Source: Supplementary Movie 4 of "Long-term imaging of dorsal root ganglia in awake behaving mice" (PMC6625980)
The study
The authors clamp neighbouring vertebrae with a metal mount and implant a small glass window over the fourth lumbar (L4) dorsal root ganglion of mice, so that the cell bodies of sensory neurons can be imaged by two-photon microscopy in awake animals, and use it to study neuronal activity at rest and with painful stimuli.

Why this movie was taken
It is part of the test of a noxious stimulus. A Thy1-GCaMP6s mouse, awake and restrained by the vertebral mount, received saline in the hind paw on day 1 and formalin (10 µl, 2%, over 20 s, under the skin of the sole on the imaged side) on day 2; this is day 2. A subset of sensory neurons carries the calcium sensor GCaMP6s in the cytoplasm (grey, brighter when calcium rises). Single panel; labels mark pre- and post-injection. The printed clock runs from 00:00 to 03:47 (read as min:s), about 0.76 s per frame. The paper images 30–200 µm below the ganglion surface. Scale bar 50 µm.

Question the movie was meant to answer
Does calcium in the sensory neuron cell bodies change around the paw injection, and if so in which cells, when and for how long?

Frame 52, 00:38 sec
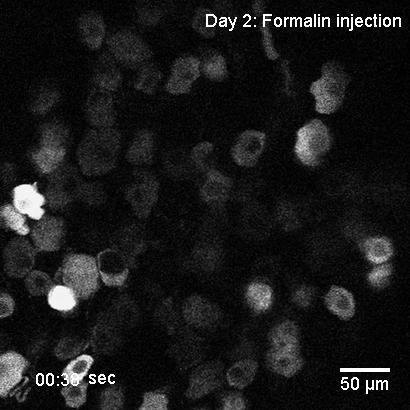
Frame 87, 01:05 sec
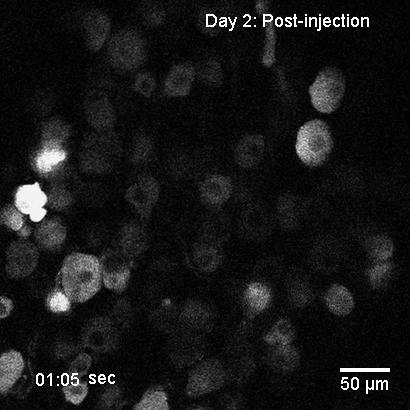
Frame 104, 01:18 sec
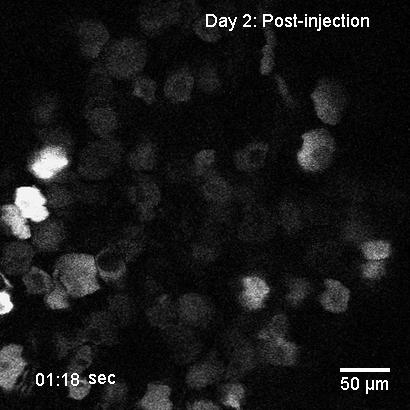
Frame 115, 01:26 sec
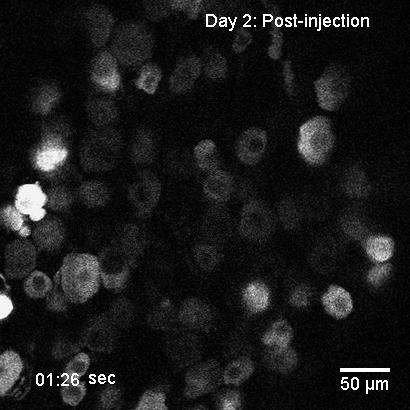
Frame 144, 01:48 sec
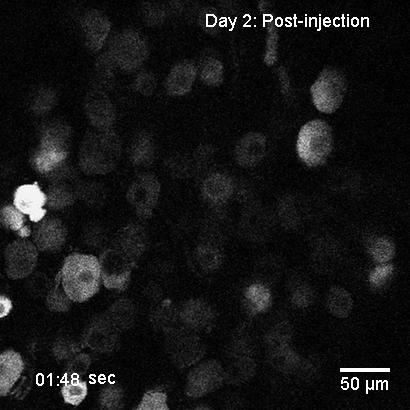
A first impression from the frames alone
One injection-responsive neuron fires in three separate epochs, the last without obvious movement almost three minutes after formalin. Seen: it saturates at 00:38, stays bright past the end of the injection, has a weaker bout near 01:14, is at baseline by 01:24, then forms a ring at 03:40 and saturates to the end. The large cell's nucleus stays visible at the relapse. It takes little part in the movement-linked volleys between. Inference: its later drive differs from the needle or volume response, and may be chemical (formalin acting on the ending), a delayed inflammatory mediator, or recovery from conduction or terminal block. A relapse this early falls inside the usual behavioural first phase, so it would not match the classical second phase.

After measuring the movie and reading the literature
Pain-sensing cell restarts three minutes after formalin
In one mouse, one sensory neuron lit up strongly when the paw was injected with either saline or formalin, but only in the formalin recording did it fall silent and then suddenly light up again about three minutes later.

What is seen is one cell in one mouse; what causes its late return is untested, because there is no paw video, no longer saline record and no reversed order of days.

The cell beside the large neuron behaves as the first reader described. It jumps from baseline to display saturation in one frame at 00:38, stays clipped for about 25 s, fades, has a second bout near 01:13 and is near baseline by 01:24. It then shows no event until frame 291 (03:40), when it forms a ring, and from the next frame it is saturated to the end. Both bouts share a centroid to within 1 px, the large neighbour does not brighten and displacement is small, so this is the same cell and not focus or bleed-through.

The saline movie, same field a day earlier, changes the meaning. The same cell gives almost the same opening: saturation at injection, a plateau that is if anything longer (67 against 48 frames above half signal) and a second bout. Two of the three epochs therefore answer injection as such. Only the third is confined to formalin: 1 of 1 formalin movie, 0 of 1 saline movie. After saline the cell shows five small late transients but no sustained return by 03:47.

Movement is not settled. Displacement at the relapse is below the movie's 95th percentile, 0 of 11 volleys triggered the cell, and only two regions pass the onset test. But three other cells rise slightly within one to three frames, and the motion index at frame 291 is above adjacent frames and similar to that at injection. 'Without obvious movement' is fair; 'without movement' would not be.

A formalin-related chemical cause is the likeliest, about 55%. A second cell starts a sustained burst at 03:21 on the formalin day only. In rat, fibres beside a formalin bleb fired after a variable, diffusion-set delay, and exposed fibres fired, fell quiet for 4-13 min and fired again (PMC8957662). Against this, another cell shows a delayed burst after saline, about 24 s after injection onset, so late onset alone is not formalin-specific.

The paper does not discuss such events, but Fig. 4b trace 1 appears to plot the 03:21 cell; the target is outside that crop. This is a well-seen example of a known kind. Its most useful lesson is the control: the cell's striking early response is not specific to formalin.

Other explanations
1. Touch or small movement of the injected paw at about 03:40. For: three neighbours rise within 1-3 frames; the cell is strongly injection-sensitive; the motion index at frame 291 is above adjacent frames. Against: index below the movie p95; only 2 ROIs pass the onset test; 0 of 11 volleys triggered the cell. 22%. Untestable without video.
2. Intermittent after-injection activity independent of formalin. For: on the saline day the cell has 5 late transients (frames 142, 158, 177, 204, 253; peaks 63-123), and another cell has a delayed burst after saline. Against: none of the target's is sustained; the formalin day has none before the relapse. 20%.
3. Recovery from terminal or conduction block (a sub-case of the chemical 55%, about 10%). For: 0 late transients on the formalin day before the relapse, against 5 on the saline day. Against: published quiescence is 4-13 min, longer than the roughly 2 min here; nothing tests excitability.
4. Focus, registration, bleed-through or splice artefact: under 3%; same centroid, steady large neighbour, small shift, rise far above noise.
The first reader's premise that the early response is what formalin did is not supported: it occurs with saline too.

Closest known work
Nearest: PMC8957662 (opened), rat single-fibre recordings. Same: variable delay by diffusion in vivo, and a first discharge, quiescence and second discharge in single C and A-delta fibres. Differs: ex vivo or anaesthetised rat; quiescence 4-13 min; no saline comparison in the same fibre in the passages read. It cites McCall 1996 and Puig & Sorkin 1996 (not opened). Left as new: only the awake-mouse example with the same cell's saline record, and a silence of about 2 min; both from one cell.
PMC6625980 (source, opened): Fig. 4b trace 1 is a formalin-only delayed burst, in a cell with no plateau at injection.
PMC11017743 (keyword passages only): GCaMP6 saturates at around 0.5 Hz in DRG neurons, limiting what the plateau says about firing rate.
PMC4575030 (keyword passages only): formalin behaviour; its recording methods as read do not describe formalin in single fibres.
PMC2681449 (abstract only): a TRPA1 antagonist blocks formalin responses in rat C fibres.
PMC11058805 (abstract only): awake L4 DRG responses to mechanical and thermal stimuli.

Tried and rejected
Correlating the target's late saline transients with three other cells gave values of 0.25 or below, but the companion event count missed almost all visible volleys, so this failed its positive control and is not counted; whether those transients follow movement is untested. The automatic ROI finder missed the target in the saline movie and the left-edge cell in the formalin movie, so its counts are minima. The pixel-wise burst search did find the target in both movies and was the one used for Movies 1 and 2. Bleed-through 20 px from the target is only 10-20 counts, so it does not explain the rise in cells 55 px or more away. Fig. 4a's third image is stamped 03:41 but its arrow in 4b sits about 3 min after injection by the scale bar; the figure was therefore used by trace position only.

